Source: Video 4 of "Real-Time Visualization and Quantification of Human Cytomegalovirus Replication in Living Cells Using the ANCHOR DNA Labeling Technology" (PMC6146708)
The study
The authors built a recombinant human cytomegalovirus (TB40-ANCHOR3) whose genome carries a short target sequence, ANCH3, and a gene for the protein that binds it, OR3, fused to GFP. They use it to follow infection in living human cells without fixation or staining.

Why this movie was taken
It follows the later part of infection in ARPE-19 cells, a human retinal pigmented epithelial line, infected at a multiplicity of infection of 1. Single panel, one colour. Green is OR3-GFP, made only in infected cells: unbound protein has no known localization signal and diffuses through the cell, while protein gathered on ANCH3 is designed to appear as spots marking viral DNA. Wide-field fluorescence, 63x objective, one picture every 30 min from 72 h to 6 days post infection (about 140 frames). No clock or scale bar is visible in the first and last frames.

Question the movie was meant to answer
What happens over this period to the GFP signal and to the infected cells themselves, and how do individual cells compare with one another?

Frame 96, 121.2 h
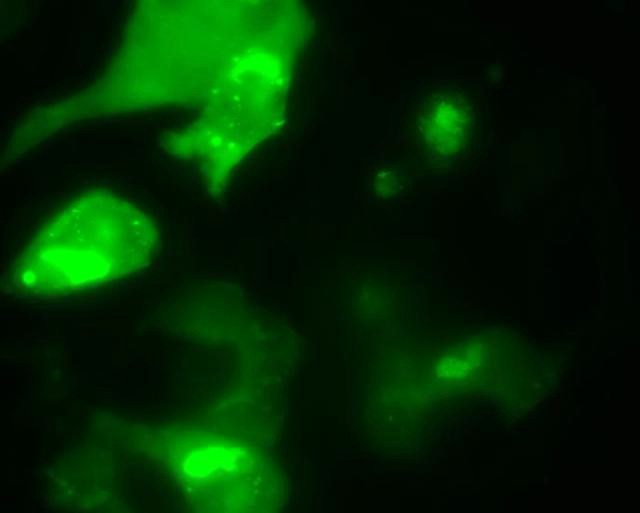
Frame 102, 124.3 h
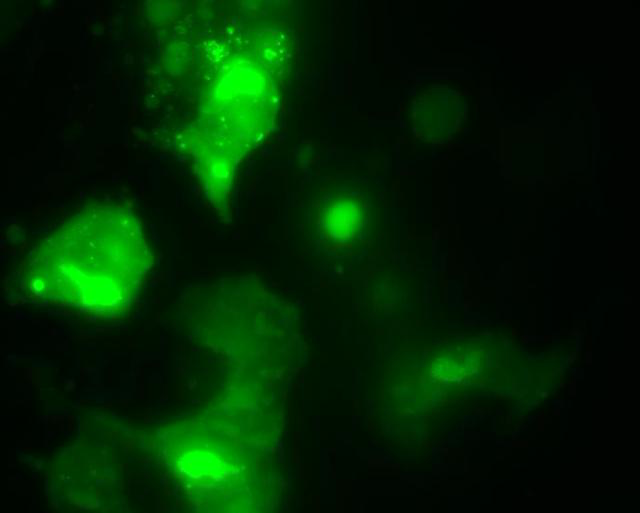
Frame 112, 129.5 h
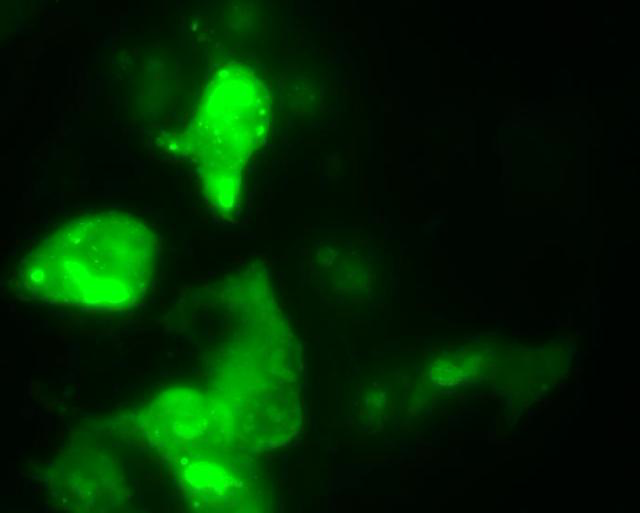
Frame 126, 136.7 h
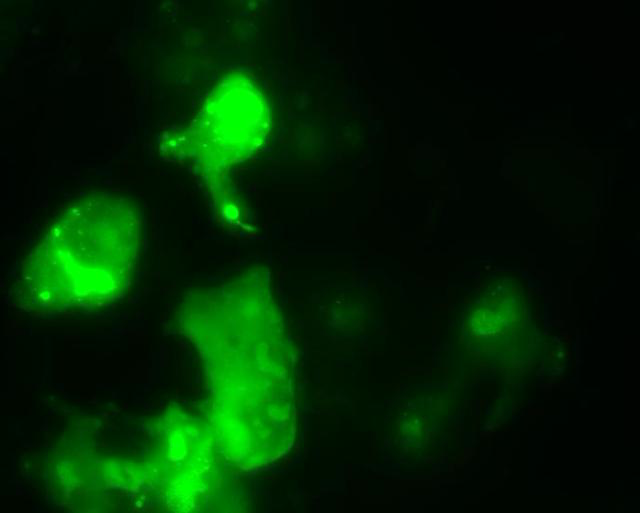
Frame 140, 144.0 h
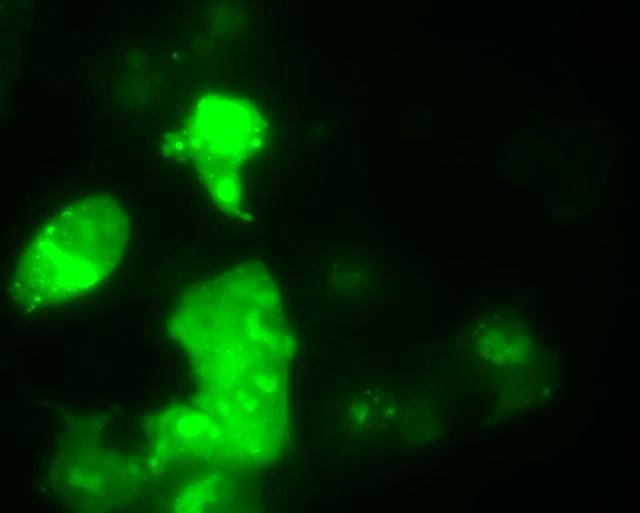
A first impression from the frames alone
Several separate bright clusters sharpen within one continuous reporter-filled mass. Seen: curved bodies appear along the lobe's edge at about 124-127 h, some inside darker ovals, persist while the lobe changes shape, and by 144 h are several separate granular clusters. Inference: these could be replication compartments in several nuclei sharing one cytoplasm. If so, pre-made OR3-GFP might reveal genomes in nuclei newly recruited to a syncytium, and the compartments would mature more in step than those in separate cells. Overlapping cells, or one lobed nucleus with many compartments, also fit.

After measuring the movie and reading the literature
Several viral DNA patches in one lobe
In one infected patch of cells, several separate bright clusters that probably mark viral DNA sit inside one or two dark nucleus-like ovals, an arrangement already known for this virus, and the movie cannot tell whether neighbouring cells had fused.

What could not be tested comes first: the movie has no nuclear or membrane label, depth sections or bleaching. Whether this is one cell, a fused cell or overlapping cells therefore stays open. Everything rests on one lobe in the only ARPE-19 movie.

HCMV copies its DNA in nuclear compartments, which appear here as patches of OR3-GFP brighter than the dark nucleus around them. In this lobe three patches persist and move with it, and a fourth departs. Two appear at about 115 and 119 h, earlier than the first reader thought. All brighten, but contrast with their surroundings rises modestly in two and not in the lower one.

The arrangement is ordinary. Two patches and a minor one share a dark oval. In the source paper, single stained MRC5 nuclei, some kidney-shaped, hold several patches, and one ARPE-19 cell shows three at 120 h. Two MRC5 cells in other movies also show two patches.

Not every measurement favours the simple account. A ridge separates the upper and middle patches in 37 of 44 frames on one side, but in only 8 of 44 on the midline. That fits two touching nuclei, a deeply lobed one, or overlap. These patches stayed apart for over 20 h, whereas the paper describes fusion in MRC5. Two of three patch pairs fluctuate together more than time-shifted controls, but an unconnected cell gave a similar correlation, so this does not show a shared pool.

Maturation in step across the mass is not supported. In the same frames the departing patch brightened fastest, then the upper, then the middle, although rounding and focus also changed. The departing patch had its own outline near 126-128 h, before a bright band joined it to the lobe again. The bright lower neighbour did not drain as the lobe filled, but it was saturated and cropped.

Fusion remains possible. Adapted TB40/E makes ARPE-19 syncytia by day 6, with several UL44-positive nuclei around one assembly compartment. BAC4-derived virus did not fuse these cells at three days; that this virus behaves alike is inferred from its BAC history.

I put one late-lighting cell with one or two nuclei at 55%, a small syncytium at 25% and overlapping cells at 18%. The patches are real, their arrangement is known, and the proposed capture of newly recruited nuclei by pre-made reporter is not shown, since reporter and patches rose gradually together.

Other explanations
1. Small syncytium sharing cytoplasm, about 25%. For: reporter looks continuous; a bright band joins S and the lobe at frames 118-120; dark ovals rim a bright zone, like TB40/E syncytia at day 6; only 1-3% of ARPE-19 cells are infected in bulk (Fig 10c), so touching infected cells hint at local spread. Against: no fusion seen; S had its own outline at frames 108-112; TB40-BAC4-derived virus was not fusogenic in ARPE-19 at 3 days, though that assay does not cover days 5-6.

2. Overlapping separate cells, about 18%. For: wide-field projection, touching cells, a cleft between S and lobe, the partial T-M ridge. Against: no complete boundary seen between T and M (midline ridge 8 of 44 frames).

3. Other, including cytoplasmic structures or image artefact, about 2% for T, M and L. The bright spot left of them, near (235,425), may well be cytoplasmic.

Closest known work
PMC6146708 (source, opened): same virus and movie; several compartments per nucleus shown; lobe and cell fusion not discussed.
PMC7232150 (opened): nearest to the syncytium reading. Epithelial-adapted TB40/E makes ARPE-19 syncytia, 3-20 nuclei at day 6, virtually all UL44 positive, at least one nucleus with very large compartments, one central assembly compartment. Differs: fixed stain, adapted virus. Left as new: only live timing, and only if this lobe is a syncytium, which is untested.
PMC12455921 (passages opened): TB40/EE fuses ARPE-19, BAC4-derived TB40 does not at 3 days.
PMC8537622 (passages opened): review of betaherpesvirus syncytia.
PMC8924372 (passages opened): live HCMV replication foci fuse, grow and become irregular.
PMC10142178 (abstract only): HCMV glycoprotein B fusogenicity.

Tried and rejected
Synchrony, mixed: detrended excess r = 0.25 (T-M, reached by 25% of time shifts), 0.48 (T-L) and 0.51 (M-L), the last two reached by none of 28 shifts. Omitting the swap frames gives 0.24, 0.50, 0.60. But an unconnected cell gave r = 0.47 with M, so about 0.5 is not specific; two others, partly saturated, gave -0.23 to -0.71.

Growth: a check compared unequal windows (S ~3 h doubling, others 9-12 h) and that contrast is withdrawn. In the same frames 101-111, excess doublings per 10 h were S 3.3 [2.9-3.9], T 1.9 [1.5-2.5], M 0.5 [0.0-0.8]; L had 5 usable frames and is uninformative. S also rounds up and changes focus then, so this is not clean replication speed.

Bridge test: one straight profile missed the T-M wedge; alignment found it; counts are mixed.

Draining of B: not seen, weak test.

